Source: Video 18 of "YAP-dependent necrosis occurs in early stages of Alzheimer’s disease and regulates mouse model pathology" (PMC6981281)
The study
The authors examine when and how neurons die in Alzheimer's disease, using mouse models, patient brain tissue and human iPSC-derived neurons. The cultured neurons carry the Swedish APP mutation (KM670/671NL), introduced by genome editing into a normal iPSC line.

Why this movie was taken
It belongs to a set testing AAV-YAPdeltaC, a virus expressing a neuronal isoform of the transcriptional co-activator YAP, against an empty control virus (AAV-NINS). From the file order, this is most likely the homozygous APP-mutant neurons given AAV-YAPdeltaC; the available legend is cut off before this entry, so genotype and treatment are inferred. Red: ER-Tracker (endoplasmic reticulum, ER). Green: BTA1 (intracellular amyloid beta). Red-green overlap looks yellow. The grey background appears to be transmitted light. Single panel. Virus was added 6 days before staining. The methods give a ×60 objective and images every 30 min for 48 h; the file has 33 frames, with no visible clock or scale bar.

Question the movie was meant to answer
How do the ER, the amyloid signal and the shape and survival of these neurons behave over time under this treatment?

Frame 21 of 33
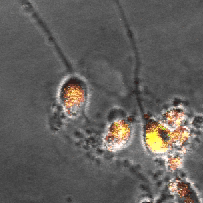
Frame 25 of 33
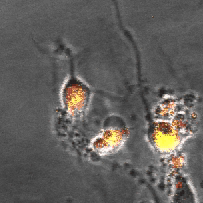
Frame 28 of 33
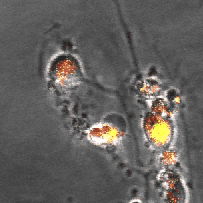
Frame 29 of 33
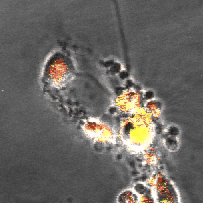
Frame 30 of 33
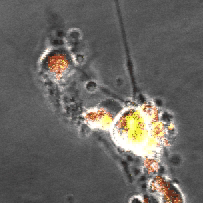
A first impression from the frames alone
A smooth, nearly unlabelled dome forms within about two intervals and then stays near-constant in size while the labelled soma flattens beneath it. Seen: no dome in frame 18, a faint one in 19, clearly larger in 20, then a sharp, phase-grey dome that tilts with the soma through frame 28, cannot be made out in 29, and is visible again in 30-33. ER-Tracker and BTA1 stay below a sharp boundary at its base, and the labelled part becomes flatter and more refractile. Known: ordinary blebs retract in minutes, and ER ballooning is the event this study follows. Inference: fast inflation followed by a plateau suggests a compartment that reached pressure or membrane equilibrium, not progressive swelling to rupture. It could be a stalled ER balloon, a stabilised plasma-membrane bleb with organelles excluded, or a displaced nucleus bulging from the soma, since a nucleus also excludes both dyes and the partner shows no clear nuclear pocket elsewhere. A stalled balloon would matter for the YAPdeltaC question.

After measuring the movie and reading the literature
Dying neuron's clear balloon, already in the paper
A clear, almost unlabelled balloon really does grow out of one neuron, but it kept enlarging slowly for as long as it could be measured, the cell got the empty control virus, and the paper already marks this same balloon with arrows in Figure 10g.

The dome is real, in one cell. The middle neuron has nothing on its upper edge in frame 18, a faint cap in 19 and a clear one in 20. The cap stays on that soma, moves with it and can be followed to the end apart from a poor view in frame 29. Inside it both labels are at background level, and the soma below becomes more refractile.

The claim that it inflates and then stops is not supported. Fitted radius rises from 9.3 px in frame 20 to 12.3 px in frame 28, with no slowing over 24-28. Later frames are obstructed; two poor fits there give about 10 px, so what happens after frame 30 is unknown. Three of three domes measured in other movies do slow or level off, so plateaus are ordinary here. The treatment premise fails: the supplement lists Movie 18 as homozygous neurons given empty AAV-NINS, so this dome says nothing about a balloon stalled by YAPdeltaC.

The event is the paper's central one. Fig. 10g shows this very cell, with white arrows on this dome, as ER ballooning in the control arm, and plots its frequency. Similar domes appear in 3 of 5 other movies opened: 4, 9 and 17. None is seen in any of the 33 frames of Movie 15 (YAPdeltaC) or Movie 16 (normal). These are selected examples, so no rate follows.

What the compartment is was not tested: no plasma-membrane dye or ER-lumen reporter was used. By inference a displaced nucleus is unlikely, since in Movie 4 the stained nucleus sits beside a similar balloon. That balloon fills evenly with EGFP-YAPdeltaC and loses it by frame 62, and the ER-Tracker ring in Fig. 6b surrounds the whole cell. Both fit an organelle-free plasma-membrane bleb better than ER lumen, each from one cell. In Movies 9 and 17 neurite contrast falls a few frames before a clear dome, which suggests a cell already failing but does not name the membrane. The authors' ER-Tracker rim and their EM, calnexin and KDEL data point to ER.

One incidental mismatch, by eye: the figure's 720 min panel resembles frames 31-33, not frame 25 as 30-minute spacing predicts. Overall: a true structure, unsupported kinetics, wrong treatment, already shown in the paper.

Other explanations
1. Ballooned ER, the authors' view (about 30%). FOR: ER-Tracker rim in Fig. 6b; EM, calnexin and KDEL in tissue. AGAINST: EGFP-YAPdeltaC fills the balloon in 1 cell. In Movie 18 rim colour (R-B 0.1-2.3, outside 0.0-0.3) is slightly raised in some frames, patchy and next to labelled soma; it decides nothing.
2. Displaced nucleus (about 6%). AGAINST: NucRed nucleus beside the balloon in Movie 4; a nucleus-like ring stays in the soma in Movie 17 while two domes form; radius here grows by a third in 8 frames. FOR: Movie 18 has no nuclear stain, and Movie 9's dome emerges on the side of the dark nuclear pocket.
3. Separate cell or debris sphere (about 2%). AGAINST: grows in place from nothing and moves with the soma over 9 frames.
4. Focus or halo artefact (1%). AGAINST: sharp rim, visible in 14 of 15 frames from 19 to 33 apart from a poor view in 29.
Kinetic claim, separate from identity: stalled or equilibrated compartment. Against in this cell up to frame 28. Elsewhere it is not rare: Movie 17's dome is level at 8.4-8.8 px in frames 22-33, Movie 9's slows (13.6 at 18, 17.4 at 28, 17.8 at 33), and Movie 4's green area is 572-638 px in frames 42-54. So 3 of 3 other domes slow or level off, and this one may have been cut off too early.

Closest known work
Nearest, opened: PMC6981281 (source). Same cell, same dome, arrows in Fig. 10g. What is left as new is only a size measurement of one dome and a doubt about the label 'ER'. Next, opened in part: PMC5341362 (TRIAD in Huntington's disease), extreme ER expansion by EM in fixed tissue, linked to 'ballooned neurons'; no time-lapse of a clear dome in the passages read. Not opened, abstract openings only: PMC3758302, swelling versus pathological blebbing (membrane leaving its cortex) in excitotoxic neurons, the same kind as the bleb reading with another trigger; PMC12779560, ballooning when membrane rupture is blocked in necroptosis; PMC7870965, balloon-like bubbling in pyroptosis.

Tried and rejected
Plateau in this cell: not supported for frames 20-28, not testable after 30. YAPdeltaC relevance: rejected, empty-virus control. Rim colour as an ER-membrane test: inconclusive. Label dip at frame 14 as death onset (labelled pixels 268, 80, 220 in frames 13-15): it recovers, so focus is as likely. Movie 9 fit at frame 17 failed (22.6 px, interval 17-29) and was dropped; Movie 9 and 17 contrast ratios are halo-affected and not relied on. Fits at 31 and 33 are reported but not read as shrinkage. Tests needed and not possible here: plasma-membrane dye, ER-lumen reporter, nuclear stain and propidium iodide in this cell, in 3D.

